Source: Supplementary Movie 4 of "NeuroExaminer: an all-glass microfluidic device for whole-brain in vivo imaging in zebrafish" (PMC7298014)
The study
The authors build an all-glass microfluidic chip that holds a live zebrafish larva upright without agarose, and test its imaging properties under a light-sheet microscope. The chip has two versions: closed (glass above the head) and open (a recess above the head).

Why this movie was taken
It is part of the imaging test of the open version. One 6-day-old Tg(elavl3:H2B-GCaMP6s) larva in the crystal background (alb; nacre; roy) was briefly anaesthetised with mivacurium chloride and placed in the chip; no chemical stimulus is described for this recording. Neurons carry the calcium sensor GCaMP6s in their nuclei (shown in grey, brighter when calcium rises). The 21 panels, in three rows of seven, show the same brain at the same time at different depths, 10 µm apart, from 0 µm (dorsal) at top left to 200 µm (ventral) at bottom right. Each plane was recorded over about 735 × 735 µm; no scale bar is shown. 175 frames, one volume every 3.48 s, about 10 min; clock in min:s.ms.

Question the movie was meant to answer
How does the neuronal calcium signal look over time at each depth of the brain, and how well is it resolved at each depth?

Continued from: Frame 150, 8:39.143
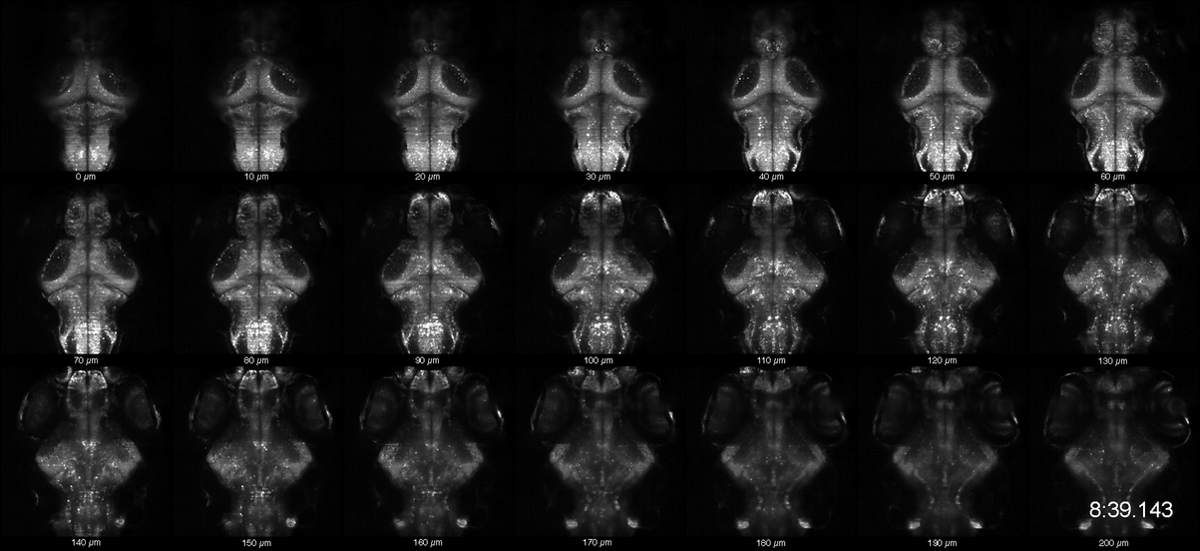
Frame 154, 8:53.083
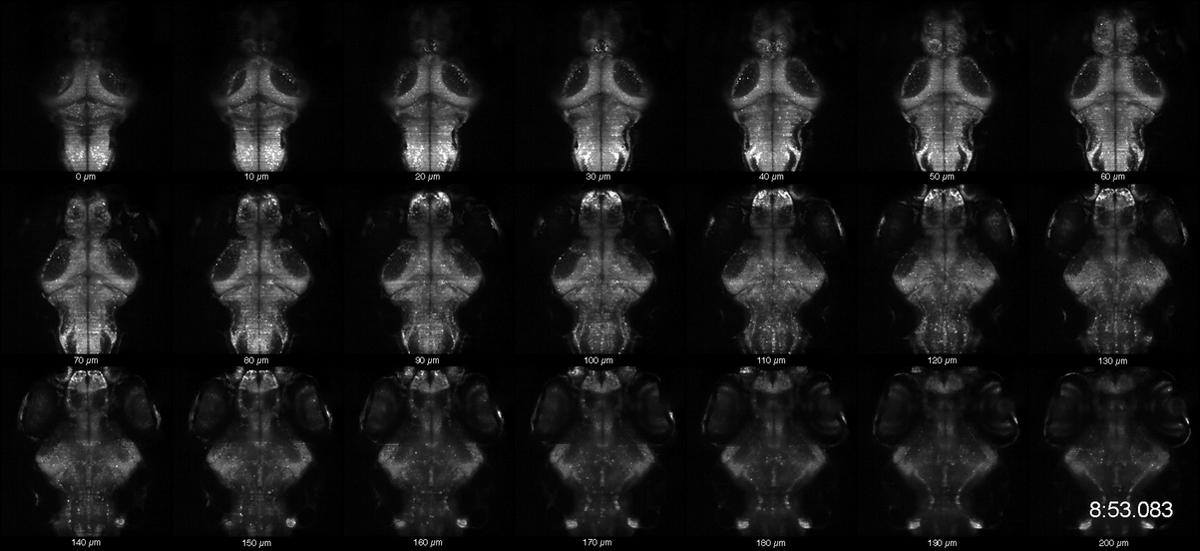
The current bout peaks at about 8:42 and ends within this interval, and calcium clears from the recruited neurons. At 8:39 the caudal hindbrain at 80-100 µm has already reached about 86% of its peak gain and the midbrain clusters between the tectal lobes about 75%; both are brightest at 8:42. This small lag gives modest support to the caudal lead I noted. By 8:46 less than half of the caudal gain remains but two thirds of the midbrain gain, and both groups stand out little by 8:53. Firing therefore probably stopped around 8:42, leaving slow nuclear decay, as after the previous bout. The peaks are about 31% above baseline in the midbrain and 37% in the caudal hindbrain, larger than last time, so the network can recruit more cells or drive them harder.

The anterior hindbrain column at 30-60 µm becomes nearly even by 8:42, because the weaker side catches up.

A ring of nuclei in front of the tectum, probably part of a habenula, becomes clearer at 40-50 µm, and the front of the telencephalon brightens at 80-90 µm. The front of the brain rises only about 2 µm here, continuing its slow nose-up tilt; that explains these two changes but not the loss of so many nuclei across depths.

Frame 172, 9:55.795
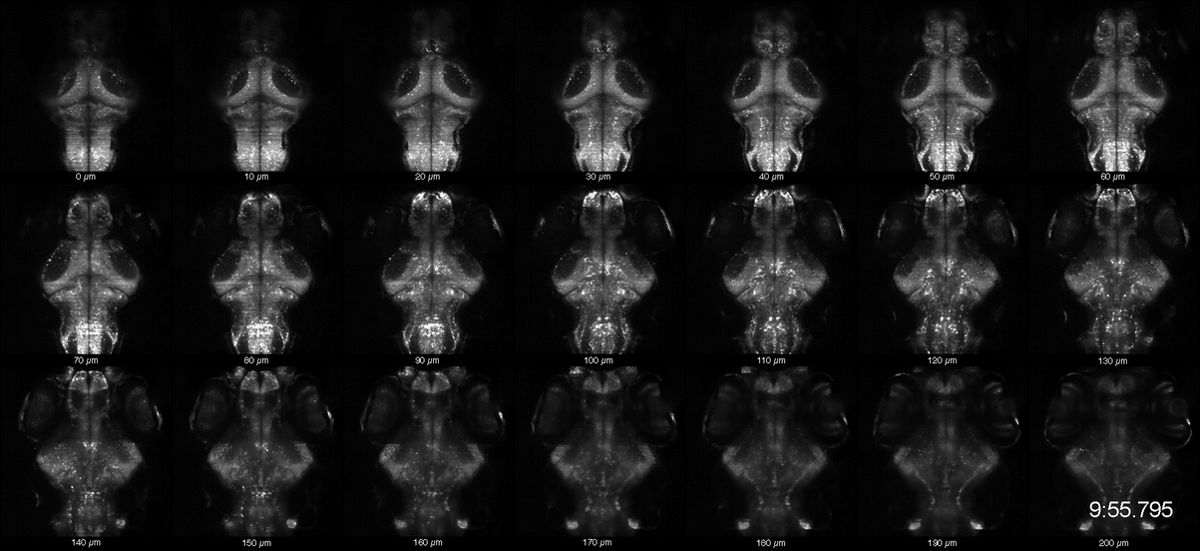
Midbrain and hindbrain neurons are firing together again, after a separate, mainly hindbrain bout earlier in the interval. At 9:10 the hindbrain jumps almost to its full peak within one volume, from about 20 to 150 µm deep, by about 30% caudally and 24% in the anterior groups, while the midbrain clusters gain only about 5%. One side of the hindbrain gains about 1.6 times as much as the other. Most of the gain is lost by 9:17, and the circuit is quiet by about 9:24-9:45.

This bout is therefore weak in the midbrain but not in the hindbrain, so the hindbrain can be recruited with little midbrain activity. As its signal starts to fall, the brain shifts sideways by about 3 µm, more in deep than in shallow planes, like a slight roll. With the one-sided recruitment this fits a weak turn or struggle, but no tail is in view.

By 9:55 the other pattern is back: calcium is high in the midbrain clusters (about 26%), the anterior hindbrain groups (25%) and, most intensely, the caudal hindbrain (35%), nearly evenly on both sides. The three previous peaks were 42 and 28 s apart and this one follows more than 45 s later, so the bouts are irregular.

The front of the brain rises by another 6 µm, so the habenular ring fades at 40-50 µm while nuclei become clearer at 20-30 µm.

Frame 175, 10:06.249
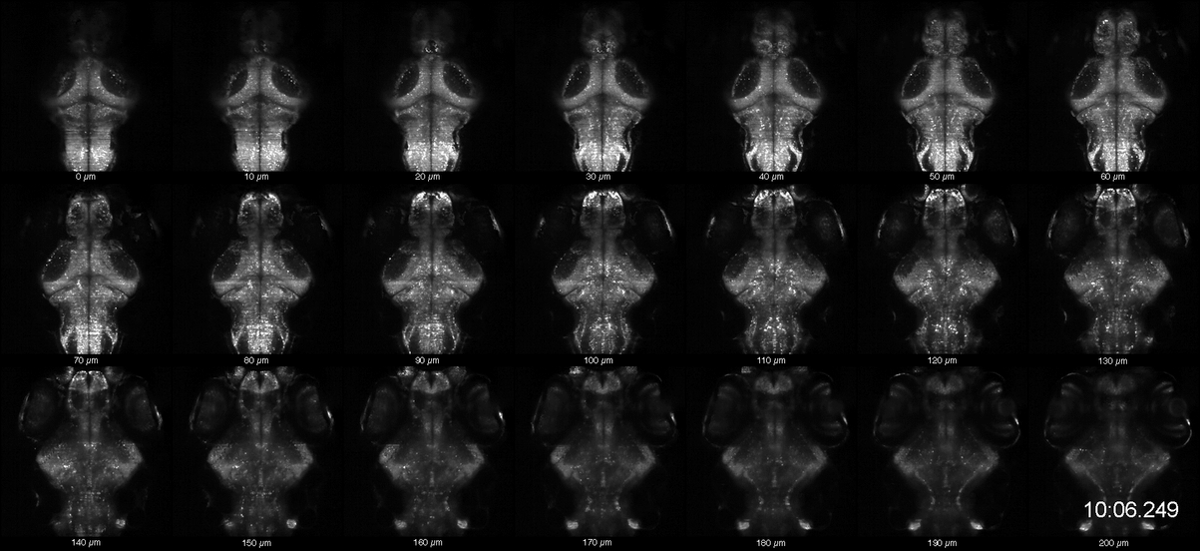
The latest coordinated bout peaks at 9:59 and then winds down, with calcium still clearing when the recording ends. At 9:55 the midbrain clusters, anterior hindbrain groups and caudal hindbrain had reached about two thirds to three quarters of their final gain. At 9:59 they stand about 40%, 37% and 48% above baseline, the largest bout of the recording. Hindbrain nuclei at 30-60 µm, nearly balanced at 9:55, now gain about 34% on one side and 25% on the other. Recruitment is thus bilateral but becomes uneven, which could bias a turn, though no movement is visible to test this.

By 10:06 about half of the gain remains in the caudal hindbrain and midline clusters, and rather more in the anterior hindbrain groups. Firing has therefore probably stopped or dropped sharply, leaving nuclear decay. This decay is slower than after earlier bouts, perhaps because firing lasted longer or calcium rose higher.

Across depths, the bouts can be followed in distinct nuclei from about 30 to 150 µm. In the deepest planes, haze may hide activity, so their apparent quiet need not mean silent neurons.

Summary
The larval brain carries calcium-sensing GCaMP6s in its neuronal nuclei, so a nucleus brightens and slowly dims as its neuron fires and stops. When recording begins, the retinas, tectum and front midbrain brighten within 3.5 s. Midbrain and hindbrain then fire in small coordinated bouts at 0:35, 0:56 and 1:20 (about 3-7%) on a falling baseline. From about 1:30 to 7:50 the hindbrain is quiet, while paired telencephalic clusters fluctuate by about 10% and the front midbrain fires once at 2:40.

Strong bouts return with peaks at 8:00, 8:42, 9:10 and 9:59, reaching 22-48% in the caudal hindbrain. The 9:10 bout hardly involves the midbrain. The same groups return, so a shared network, possibly premotor or arousal-related, probably drives them.

The head also tilts nose-up. Over the recording the front rises by about 33 µm, the midbrain by about 20 µm and the caudal hindbrain by less than 10 µm, most of it after 5:45.

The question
The movie answers this partly. Single bright nuclei and changing activity are clearest from about 30 to 130 µm, with some nuclei followed to 150 µm: compare the quiet 6:47 frame with 8:39 and 9:59. At 0-20 µm the dorsal hindbrain is resolved, but little forebrain is in view. At 160-200 µm nuclei become sparse and hazy; scattering is the likely cause, and low activity cannot be excluded. The late bouts show that the sensor still responds after eight minutes. However, the tilt changes which cells lie in each plane, most of all in the forebrain, and no traces or resolution measurements are shown.

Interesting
First, bouts come early and late with a long quiet period between. The late peaks are 28-49 s apart, the early ones 21-24 s. In the paper's closed-chip recording, similar bouts fill the first five minutes and then fade, so they do not simply mark a drug wearing off. Light onset, arousal or attempted swimming are possible. I am confident of the bouts but not of their cause. Motor-nerve recording at different times after mivacurium would test this.

Second, the caudal hindbrain leads the midbrain slightly in several bouts, recruitment is often lopsided, and small sideways slips of the brain accompany the 8:00 and 9:10 bouts. This could reflect a hindbrain origin and weak movement. Confidence is low at 3.48 s sampling; faster imaging with a view of the tail, then silencing the early cells, would test it.

Third, the retinas brighten by about 20-30% within 10 s, hold until about 0:24, then dim slowly. The matching tectal onset makes a response to the beam likely, though adaptation and bleaching cannot be separated afterwards. Keeping the beam off the eyes, or using blind larvae, would test this.

Fourth, the telencephalic swings are shared by both lobes while the brain is still. They are probably real forebrain activity, and faster imaging could show which side leads.

